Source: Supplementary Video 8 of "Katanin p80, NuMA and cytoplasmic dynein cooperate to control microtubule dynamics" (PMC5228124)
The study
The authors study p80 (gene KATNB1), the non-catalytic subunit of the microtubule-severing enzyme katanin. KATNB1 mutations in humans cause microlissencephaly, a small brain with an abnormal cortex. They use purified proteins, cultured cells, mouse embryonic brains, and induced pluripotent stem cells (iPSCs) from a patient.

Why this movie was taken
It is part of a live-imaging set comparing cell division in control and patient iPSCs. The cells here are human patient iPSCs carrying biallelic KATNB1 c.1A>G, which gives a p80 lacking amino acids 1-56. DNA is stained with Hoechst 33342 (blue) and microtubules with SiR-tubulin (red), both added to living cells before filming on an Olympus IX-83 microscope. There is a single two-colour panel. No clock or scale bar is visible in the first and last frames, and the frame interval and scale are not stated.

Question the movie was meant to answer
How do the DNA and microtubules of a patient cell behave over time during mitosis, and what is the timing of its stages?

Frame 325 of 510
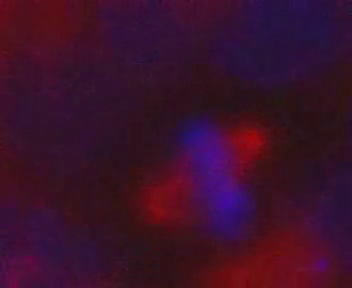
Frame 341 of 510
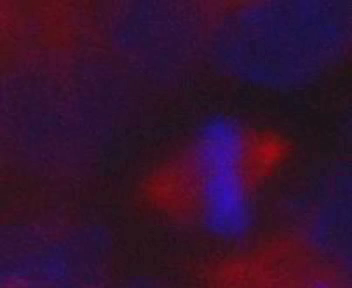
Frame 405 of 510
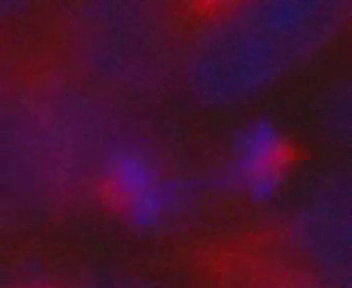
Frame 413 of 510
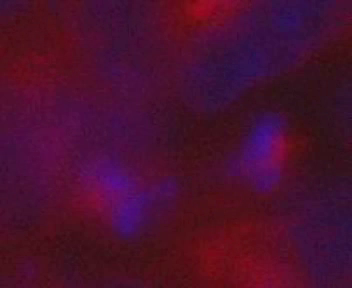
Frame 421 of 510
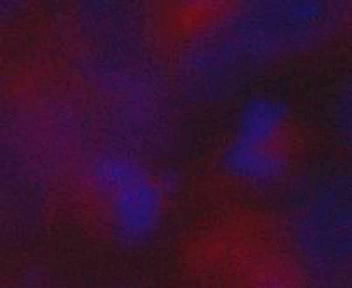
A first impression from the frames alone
The last chromosomes to line up lie at the end of the plate where the sisters later stay joined and form the DNA thread. Seen: a Hoechst lobe juts from the lower end of the plate toward the compact pole at about frames 291-325 and is absorbed by about 341. At about 392 the separating sets are still joined near that end, and at 401-410 a thread runs from it before becoming a trailing knob at 413-421. Inference: late-aligning chromosomes may have kept merotelic or otherwise faulty attachments, or entangled arms, which the checkpoint does not sense. That would link the long metaphase to the segregation error. The notes treat the lobe and the bridge separately. Chance overlap and plate tilt remain possible because no chromosome can be followed individually.

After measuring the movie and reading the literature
DNA thread real; link to late chromosomes unproven
In the one patient stem cell filmed dividing, a DNA thread really does join the separating chromosome sets in the same third of the plate as an earlier bulge, but a flat plate had formed long before that bulge and again after it, and no chromosome could be followed, so nothing shows that a late chromosome formed the thread.

First, what could not be shown: no chromosome can be followed from lobe to thread, and there is only one patient anaphase. The test that could be run, whether the lobe was the last part to align, came out against the claim.

Late-arriving chromosomes may carry bad attachments into anaphase. The first reader proposed that this cell shows it: a DNA lobe at one end of the plate is absorbed, and a thread later appears there.

Both structures are seen, in 1 of 1 patient anaphases. The file holds about 51 true images. The lobe is an 8-9 px bump in the lower third, clearest at frames 310-320 and gone by 350. The thread spans the gap at frame 410 with about 30% of the brightness of the chromosome sets and leaves two stubs. Mid-gap signal is only 4-12% in 2 of 2 control anaphases. Thread and lobe share the lower third, not the tip.

'Last to line up' fails. The plate averaged 35 px wide at frames 40-140, broadened to 42-47 px, then returned to 39 px. Frames 350-380 are flat on the lobe side apart from a final bump at the upper end. Bumps of at least 7 px appear in the lower third in 5 of 36 images and in the upper third in 4 of 36.

The spindle tilted for part of this time: pole spacing fell from 113 to 99.5 px at frames 210-300 and recovered. Tilt is not the whole story. The plate was already broad at 160-200 and still broad at 310-330 with near-normal spacing, and on the lobe side larger bumps are nearly confined to that third. A truly protruding chromosome is therefore possible. It would be one that left an aligned plate, and nothing identifies it with the thread.

A faint DNA dot beside the same end at 60-230 has 0.3-0.6% of the plate's signal and vanishes at a brightness drop; its fate is unknown.

My reading is a real bridge after a long metaphase, with a coarse positional coincidence (about 62%). The cause of the bridge is untested; dye and light damage remain possible.

The source passages, Figs 2 and 3 and Supplementary Fig. S3 report prolonged metaphase and other defects but not this bridge. S3c shows another patient time strip whose plate loosens and re-forms. The nearest paper, PMC6359495, established the general link with marked chromosomes in HeLa, where missegregating cells had shorter metaphase. What is left as new is one unreported bridge.

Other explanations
1. First reader's view: a late-aligning chromosome with faulty attachment becomes the bridge. About 12%. For: same third; late-aligning chromosomes lag more in HeLa (PMC6359495). Against: flat plate in 11 of 11 acquisitions at f40-140, long before the lobe; flat again at f350-380; no identity; the thread spans the whole gap, which suits a stretched or entangled chromatid better than a compact laggard.

2. A chromosome or arm left an already aligned plate, rejoined, and later bridged. About 14%. For: tilt does not explain the lobe at f310-320 (width 45 px, spacing 110 px) or the broadening at f160-200; lobe-side bumps are confined to that third. Against: no identity; flat acquisitions in between. A protruding chromosome WITHOUT a link to the bridge is more likely than this and is included in the best explanation.

3. Hoechst and light damage as the cause of the bridge (separate question, compatible with all the above): perhaps 30%. For: authors note dye cytotoxicity; SiR-Hoechst with light causes bridges (PMC10509460). Against: 0 of 2 control anaphases with Hoechst show a thread; the published dye bridges involve nearly all chromatids. No unstained movie exists to test it.

4. The off-plate dot became lobe and bridge: about 4%. Against: mass 0.3-0.6% of the plate, below the roughly 2% of an average chromosome. Not excluded, because it vanishes at a brightness step.

5. Compression or overlap made the thread: under 3%; it fills the gap through one full acquisition and leaves two stubs in the next.

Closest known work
Nearest: PMC6359495 (passages opened). Same: late-aligning chromosomes lag more often, shown by photo-marking them in HeLa. Differs: they tracked identity; missegregating cells had SHORTENED metaphase and delaying anaphase helped, whereas this cell had a long metaphase. Left as new here: only a single unreported bridge in one KATNB1 patient iPSC; the link itself is not shown.
Also opened in part: PMC8629432 (metaphase kinetochore motion predicts lagging); PMC9066052 (misaligned chromosomes delay mitosis and missegregate); PMC10509460 (dye and light bridges); PMC11350214 (hiPSCs already show about 5% lagging, 18% with replication stress).
Abstract only: PMC4718638 (chromosome bridges rarely break in anaphase).
Two KATNB1 searches returned no bridge or lagging report.

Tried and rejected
Tests the claim needs: (1) follow one chromosome from lobe to thread: cannot be run, single plane and unmarked DNA. (2) Was the lobe the last to align: run, came out against. (3) Does bridge position follow lobe position across cells: cannot be run, one patient anaphase. (4) Control and p80-restored cells: only 2 control anaphases, no restored cells. (5) Dye-free control: none.
Rejected: tilt as the explanation of all broadening (fails at f160-200 and f310-330); the dot as source of the lobe (too faint, but not excluded); a check pole spacing (ran to its search limit, redone); the 0.29 value at one edge of a control gap in a check (glow from the left set) and 0.15 and 0.12 beside it; 0.32 at the edge of the f420 gap is the stub. Control movie frames f57-71 show a plate knob in one cell that later separates without a thread, by eye only.
Unopened movies: in vitro assays and neural progenitors, none described as iPSC division.

